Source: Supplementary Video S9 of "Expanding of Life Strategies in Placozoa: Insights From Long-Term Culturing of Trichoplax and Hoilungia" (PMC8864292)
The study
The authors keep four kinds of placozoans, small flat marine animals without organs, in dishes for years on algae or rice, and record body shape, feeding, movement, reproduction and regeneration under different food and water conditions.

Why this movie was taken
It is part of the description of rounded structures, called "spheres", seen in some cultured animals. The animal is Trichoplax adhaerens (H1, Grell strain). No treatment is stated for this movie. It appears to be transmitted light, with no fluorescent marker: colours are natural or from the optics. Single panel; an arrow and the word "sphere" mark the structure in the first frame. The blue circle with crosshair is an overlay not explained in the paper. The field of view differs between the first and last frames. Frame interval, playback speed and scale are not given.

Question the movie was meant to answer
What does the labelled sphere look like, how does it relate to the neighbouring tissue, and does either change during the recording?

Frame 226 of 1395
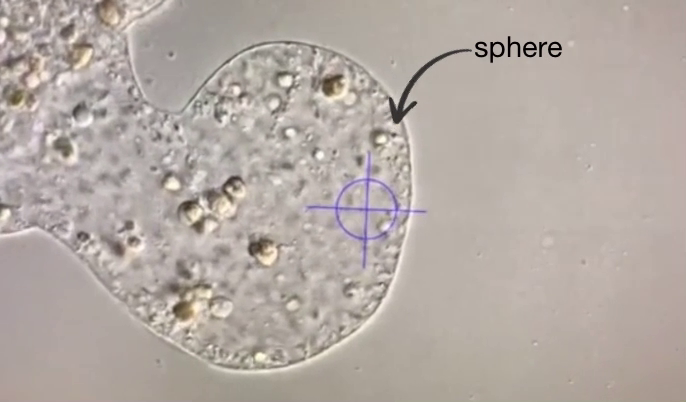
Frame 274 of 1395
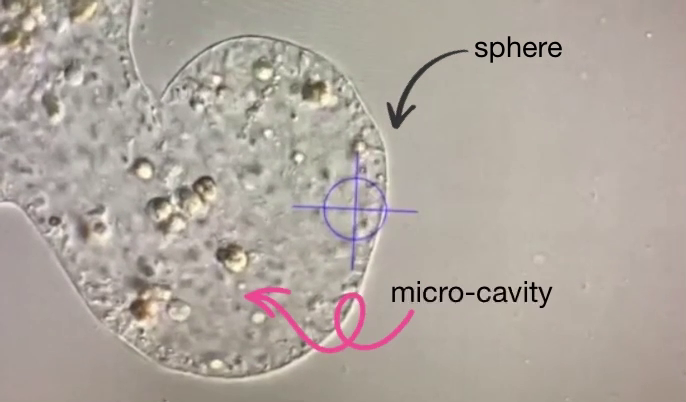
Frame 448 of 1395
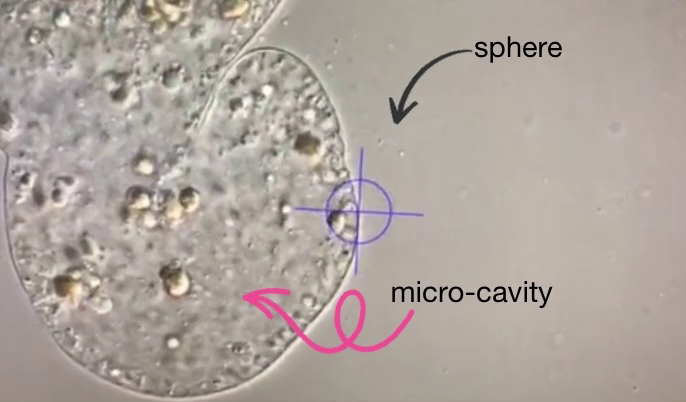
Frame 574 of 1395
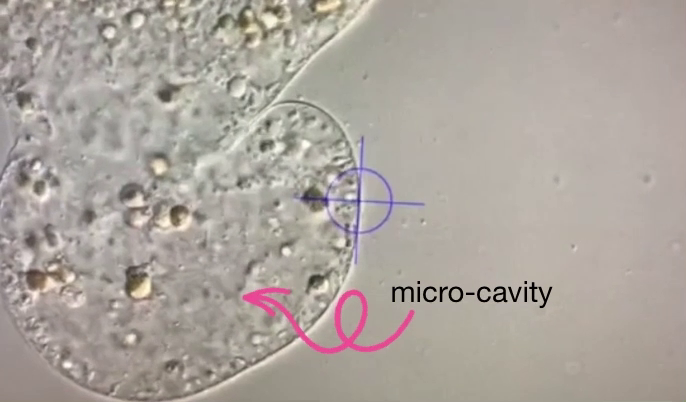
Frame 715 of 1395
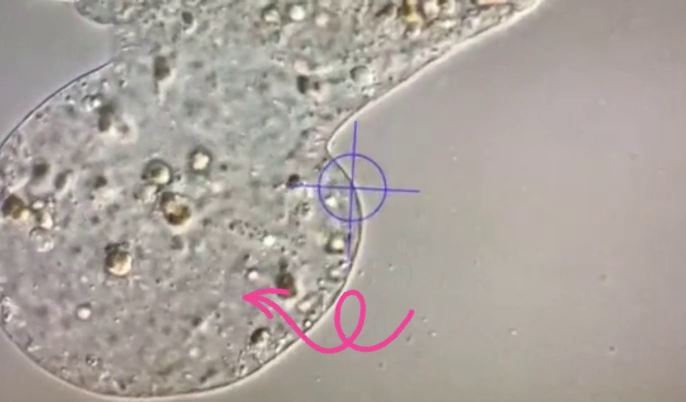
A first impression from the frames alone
A line of fine granules runs from the closing crease to the central cluster, which then splits where the line meets it. As the cleft shuts, a chain of small refractile granules runs from its inner tip toward the central cluster (clearest at 358-398). By 438-478 the cluster has parted into two halves, with granular material in the gap where this line meets it. The notes record the gap but leave it unexplained. The fold may continue inside the animal as an internal crease or a strained sheet of fiber cells, so that bending at the margin rearranges inclusions deep in the sphere. Alternatively, a pre-existing seam between two tissue sheets may guide where the fold forms.

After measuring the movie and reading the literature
Granules near a fold; cluster turns, barely splits
In one bulging placozoan, specks lie between a closing crease and a clump of round bodies, but the specks and the clump's narrow gap were there before the crease formed, and the clump mostly turned with its tissue instead of being visibly split.

One limit comes first: this is one cluster and one crease in one animal, with no focal stack. Depth, cell identity and mechanical cause are untested.

The movie shows a thin, clear bulge of a Trichoplax, called a sphere, joined to the thick body. The notch between them closes into a bright crease (frames 259-400). Inside the sphere sits a cluster of round brownish bodies, probably fibre-cell inclusions judging by Figure 8.

The first reader saw a line of granules from crease to cluster, and a split where the line meets it. The granules are there, but they do not arise with the crease. Specks at the notch and both marks that I followed (2 of 2) are visible at frames 100-199, when the notch is wide open. Later, one mark sits 6-13 pixels off the tip-to-cluster line in 6 of 6 sampled frames; the other stays near it (tip read by eye). A second granule row swings from near-vertical to horizontal with no crease on it.

The split is not a distinct event. The same bright gap separates the left and middle bodies at frame 142. Their spacing grows from 27.8 to 33.4 pixels by frame 319, then only to 34.4 by frame 478, within a tracking spread of about 1.3. As a control I measured other feature pairs around the cluster: 51 of 85 widened as much or more over the same frames. What changes strongly is orientation. The cluster axis turns 31 degrees while the surroundings turn about 20-24 the same way. The bodies also change appearance and later overlap, suggesting tilt in depth.

Some measurements go the other way. From 397 to 478 the spacing rises by 9%, more than most control pairs, although 59 of 212 do as much. The local fit under-predicts it, and the cluster turns somewhat more than its surroundings. The link between spacing and crease distance is inconclusive. A weak inward pull, or a seam guiding the fold, is therefore not excluded.

The source paper does not mention the line or gap in the parts read, but shows the likely parts: fibre cells with brown inclusions, neuroid-like cells with processes, and an inclusion-lined boundary. Supplementary Images 4, 7 and 8 add nothing on folding. A microscopy study describes fibre-cell processes linking the layers and notes that contractility lacks documented support. None of five other movies resolves the feature.

Verdict: granules real, causal split not supported. A focal series during folding would settle the rest.

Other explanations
1) Out-of-plane tilt makes the gap look wider. For: the dark part of body C changes size and C later overlaps B. Against: no focal stack to prove it. May contribute, 60% (not exclusive with the main reading).
2) Fold strain passed inward along an internal crease or fibre-cell sheet opens the cluster. For: alignment with the gap, late 8.7% widening at 397-478, excess over the local fit at 418-478. Against: widening within the ordinary range of control pairs, mostly earlier, no clear link to tip distance, tip at least about 55 px away. 8%.
3) A pre-existing seam guides where the fold forms. For: specks between notch and cluster before closure, 5 of 5 sampled frames aligned. Against: K leaves the line in 6 of 6 later sampled frames; the second row carries no fold. 10%. One event cannot exclude it.
4) Pure artefact. No identical consecutive kept frames at 130-680 (smallest difference 2.9 grey levels); features persist for hundreds of frames. 3%.

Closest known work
Nearest: PMC8864292 (source, opened): same spheres, inclusions, fibre and neuroid-like cells, and an inclusion-lined boundary; it does not describe the motion of granules or cluster during folding in the parts read. PMC8639732 (opened, passages): fibre cells have long branching processes contacting each other and both epithelia, with large inclusions; says muscle-like contractility lacks documented experimental support; no spheres in the passages read. PMC11747439 (opened, passages): reviews spheres and the fibre-cell network with proposed contractile roles; no such event in the passages read. PMC5771587 and PMC11751234: search only, not opened. Left as new: only the unremarkable motion of one cluster; no finding.

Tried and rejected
Affine prediction of cluster strain: residuals 2.5-6 px, too coarse to prove or exclude a small local excess. Crease tip against gap: eye-read tips, n = 11, inconclusive. Control pairs: broad scatter (5-95% range 0.81-1.37 at 319-478), so the test excludes an exceptional split but not a few per cent of local strain. Tracking past about 700: body D lost and spread 2-3 px, so later reversal not used. The track for single inclusion F fell off target and was dropped. Focus depth: not testable, no z-stack. Other movies: too coarse.

